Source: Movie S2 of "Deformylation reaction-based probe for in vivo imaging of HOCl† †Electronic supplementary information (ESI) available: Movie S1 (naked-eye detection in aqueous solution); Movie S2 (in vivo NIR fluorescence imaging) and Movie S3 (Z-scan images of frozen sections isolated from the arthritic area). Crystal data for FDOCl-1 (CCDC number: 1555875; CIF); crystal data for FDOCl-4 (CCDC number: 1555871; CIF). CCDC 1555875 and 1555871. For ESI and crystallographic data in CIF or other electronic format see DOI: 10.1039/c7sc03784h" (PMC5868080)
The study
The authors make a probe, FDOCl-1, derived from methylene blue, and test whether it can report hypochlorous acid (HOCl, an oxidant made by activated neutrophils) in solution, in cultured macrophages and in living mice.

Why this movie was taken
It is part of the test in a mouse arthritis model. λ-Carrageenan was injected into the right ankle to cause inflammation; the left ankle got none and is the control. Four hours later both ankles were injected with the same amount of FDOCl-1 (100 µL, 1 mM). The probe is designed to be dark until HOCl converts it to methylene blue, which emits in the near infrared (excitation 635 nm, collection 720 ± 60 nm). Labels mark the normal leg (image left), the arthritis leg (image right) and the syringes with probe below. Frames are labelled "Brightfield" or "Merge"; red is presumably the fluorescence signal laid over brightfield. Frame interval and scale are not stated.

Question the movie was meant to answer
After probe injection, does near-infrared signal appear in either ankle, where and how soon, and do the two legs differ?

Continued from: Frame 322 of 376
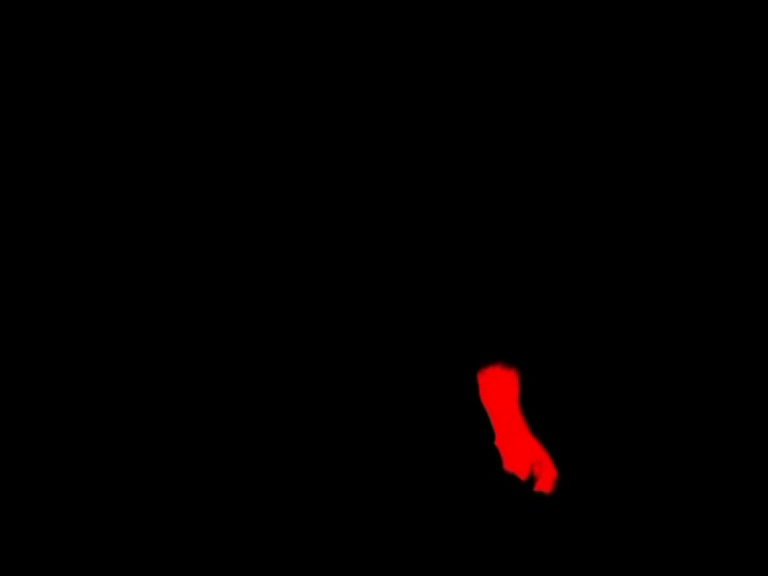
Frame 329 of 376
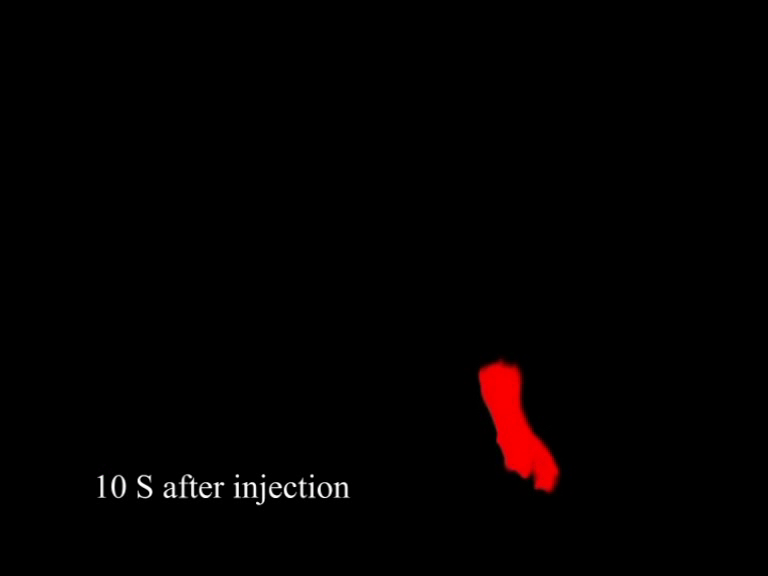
The inflamed foot is still turning over FDOCl-1 at 10 s, most clearly in the former notch: its last dim pocket brightens until it matches its surroundings, leaving only the narrow cleft open toward the toes. Because the pocket fills where it lies, this fits probe already in the tissue being uncapped by HOCl, probably from neutrophils, with inward seepage or scattered light still possible. The cleft may be a space between parts of the foot.

Outside the pocket little is gained: the total lit area is almost unchanged. The whole region shifts slightly, mostly sideways away from the normal leg and a little toward the heel, with the toe side moving most. The small advance at the far end is therefore largely limb or camera movement rather than spreading dye.

Between the 7 s and 10 s captions the lit area more than doubled, so conversion has stayed fast. The captions are spaced at about the pace of the earlier ones, so any skip at the earlier abrupt step was probably short, under about a second, and may not have happened at all. The normal leg remains dark at 10 s; unequal delivery is still not excluded.

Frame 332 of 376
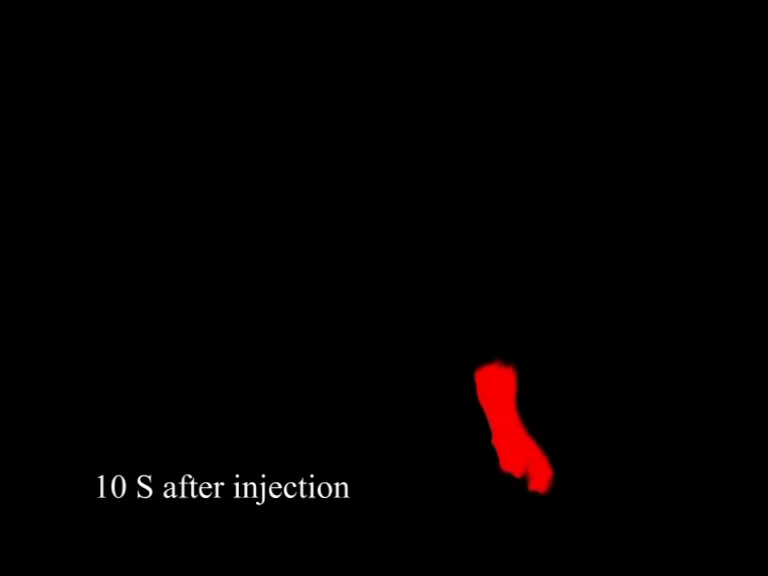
The inflamed foot mostly moved over these three frames, with no clear new conversion of FDOCl-1. The methylene blue region slides toward the normal leg almost as a rigid body, keeping its length, width and narrow cleft. The toe-side end travels slightly further than the opposite end, so a small swing of the limb is more likely than a pure camera shift. Breathing, handling or a reflex twitch under light anaesthesia could cause it, but the frames cannot say which.

This strengthens the earlier suspicion that limb movement contributed to the apparent advance at the far end. It also fits dye held within the foot, since flanks, cleft and tips travel together; a front of spreading dye would advance at one margin without the opposite one retreating. HOCl may still be uncapping probe, but a saturated interior would hide it. The normal leg remains dark under the same 10 s caption, with unequal delivery still possible.

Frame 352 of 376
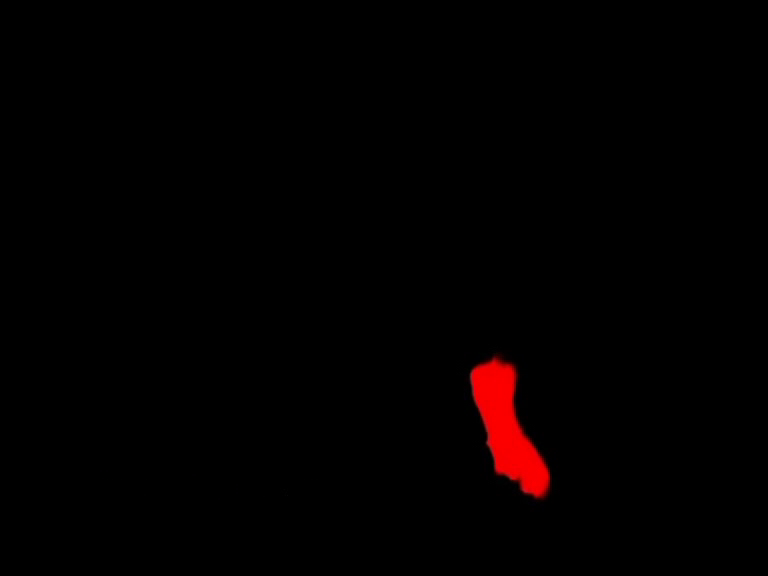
The inflamed foot is still gaining methylene blue signal, most clearly in the narrow cleft toward the toes. The cleft closes progressively from its inner end, leaving only a shallow notch. The lobes on either side drift together rather than toward each other, so toes pressing together is unlikely. I therefore correct my reading of the cleft as a probable gap: most of it was probably tissue below the display threshold. FDOCl-1 there may be newly uncapped by HOCl, probably from neutrophils, but dye seeping in from both sides, or light scattered from the bright lobes, could also bridge so narrow a strip.

The signal extends slightly at both ends while the whole foot drifts a little further toward the normal leg. Drift alone would not lengthen it at both ends, so a small real gain is likely. The normal leg stays dark, with unequal delivery not excluded. The 10 s caption was held and has now gone, so no rate follows.

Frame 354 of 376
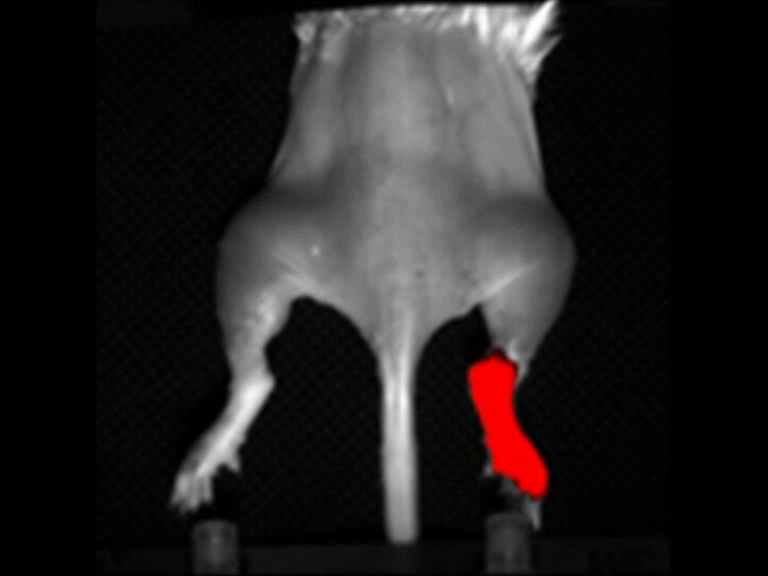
The inflamed limb's methylene blue can now be placed anatomically: brightfield under the signal shows it running from about the heel and ankle to the toe bases. The signal itself changes little. The end I presumed to be toe-side is indeed toward the toes, and the flanks roughly follow the foot's margins, so no tendon sheath or other internal barrier is needed to explain the sharp edge.

The toes, upper shank and tail show no signal, which fits local conversion of FDOCl-1 with little visible escape through blood or lymph. Carrageenan swelling often spreads beyond the injection site, and 100 µL is a large volume for a mouse ankle, so bulk flow probably carried probe or dye through the foot, with neutrophil HOCl as the likely oxidant.

The normal leg remains dark from thigh to toes, though unequal delivery is not excluded. Body, limbs, fur and syringes all match the picture shown before injection, so the anatomy appears to predate both the dye and the foot's movement, and these borders are approximate.

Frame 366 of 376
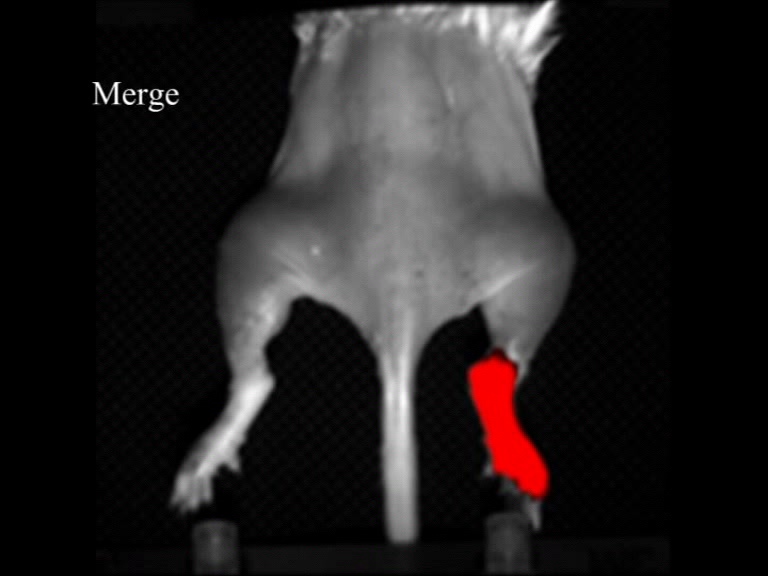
Neither leg visibly changed: methylene blue still fills the inflamed limb from about the heel to the toe bases, its dim fringe at the heel end neither advances nor brightens, and the normal leg stays dark. After such steady growth, this complete stillness probably means one composite picture is being held, so it is not evidence that FDOCl-1 or HOCl has run out.

The "Merge" label confirms that fluorescence is laid over brightfield. The syringes still sit beyond the toes exactly as they did before injection, so the anatomy is most likely the pre-injection picture, and the heel and toe borders remain approximate.

The final state fits local HOCl production, probably by neutrophils drawn in by carrageenan, uncapping probe within about 10 s on the movie's clock. The movie identifies neither the cells nor the oxidant; blocking myeloperoxidase or scavenging HOCl would test both, and unequal delivery remains possible.

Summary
In carrageenan inflammation studied elsewhere, recruited neutrophils make superoxide and peroxide, and their myeloperoxidase turns peroxide into HOCl. HOCl removes FDOCl-1's formyl cap and releases near-infrared-emitting methylene blue, so signal reports oxidant meeting probe, not neutrophil number. Before injection the movie shows only anatomy. At "Injection finished" (frame 40), a faint speck appears in the middle of the inflamed foot, and by 1 s (frame 87) it is a compact spot. It becomes a short streak by 3 s (frame 124), roughly doubles in area around 5 s (frames 166–213), and extends toward the heel by 7 s (frame 260). By 10 s (frame 329) methylene blue spans most of the foot. At a fixed brightness cutoff, lit area grows about 2.3- to 2.4-fold between successive captions from 3 to 10 s. Growth is uneven: the whole patch dips several times, by up to a third in area, then recovers. Dim pockets between the toe-side lobes fill where they lie, which suggests conversion of probe already there, though arriving dye or scattered light could contribute. The final overlay, apparently on the pre-injection picture, places the signal from about heel to toe bases. The normal leg never lights up.

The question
Yes: near-infrared signal appears only in the arthritis leg, is visible by frame 40, is clear by 1 s (frame 87) and covers most of the foot by 10 s (frame 329). The normal leg stays dark throughout, and the overlay (frames 354 and 366) shows which limb is lit. The movie answers where, how soon and whether the legs differ clearly for this animal. It only partly supports HOCl as the cause: it shows one mouse, no oxidant inhibitor, no vehicle injection in place of carrageenan in the control ankle, and no check that both ankles received equal probe. A different HOCl probe in the same model gave negligible signal in ankles injected with buffer instead of carrageenan (PMC6096987), which supports the reading here. Tissue outside the signal is completely black, so a display floor could hide weak conversion in the normal leg, and saturation prevents a reliable measure of the difference or the rate.

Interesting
1. The inflamed limb lights first in the midfoot, below the labelled ankle, and reaches the heel later (frames 40–322). This could mark the needle tip or a local oxidant hotspot; I favour the needle, with low confidence. Co-injecting an always-on dye of another wavelength, then staining sections for neutrophils and myeloperoxidase, would separate them.

2. Signal covers much of the foot within 10 s, far too fast for diffusion alone. Injected fluid probably flowed through swollen, loosened tissue, during or before the imaging, and met oxidant there (moderate confidence). Part of the slow filling may be the uncapping reaction itself: in the study's cuvette movie the dye's colour keeps deepening for hundreds of frames after HOCl is added, though mixing could contribute. Dilution may also brighten self-quenched dye (PMC8997777). An always-on tracer in both feet would show whether inflammation widens spread. Injecting methylene blue itself into a normal foot would show how far dye alone travels.

3. Methylene blue shows no sustained loss, although tissues can reduce it to its colourless leuco form. The brief dips (frames 66–87, 129–135, 263–269) mostly affect the whole patch at once and reverse, so they look more like changes in detection than chemistry. Conversion may outpace reduction, or saturation may hide loss (low confidence). Longer, unsaturated imaging with a myeloperoxidase inhibitor or HOCl scavenger added after the signal appears would test this.

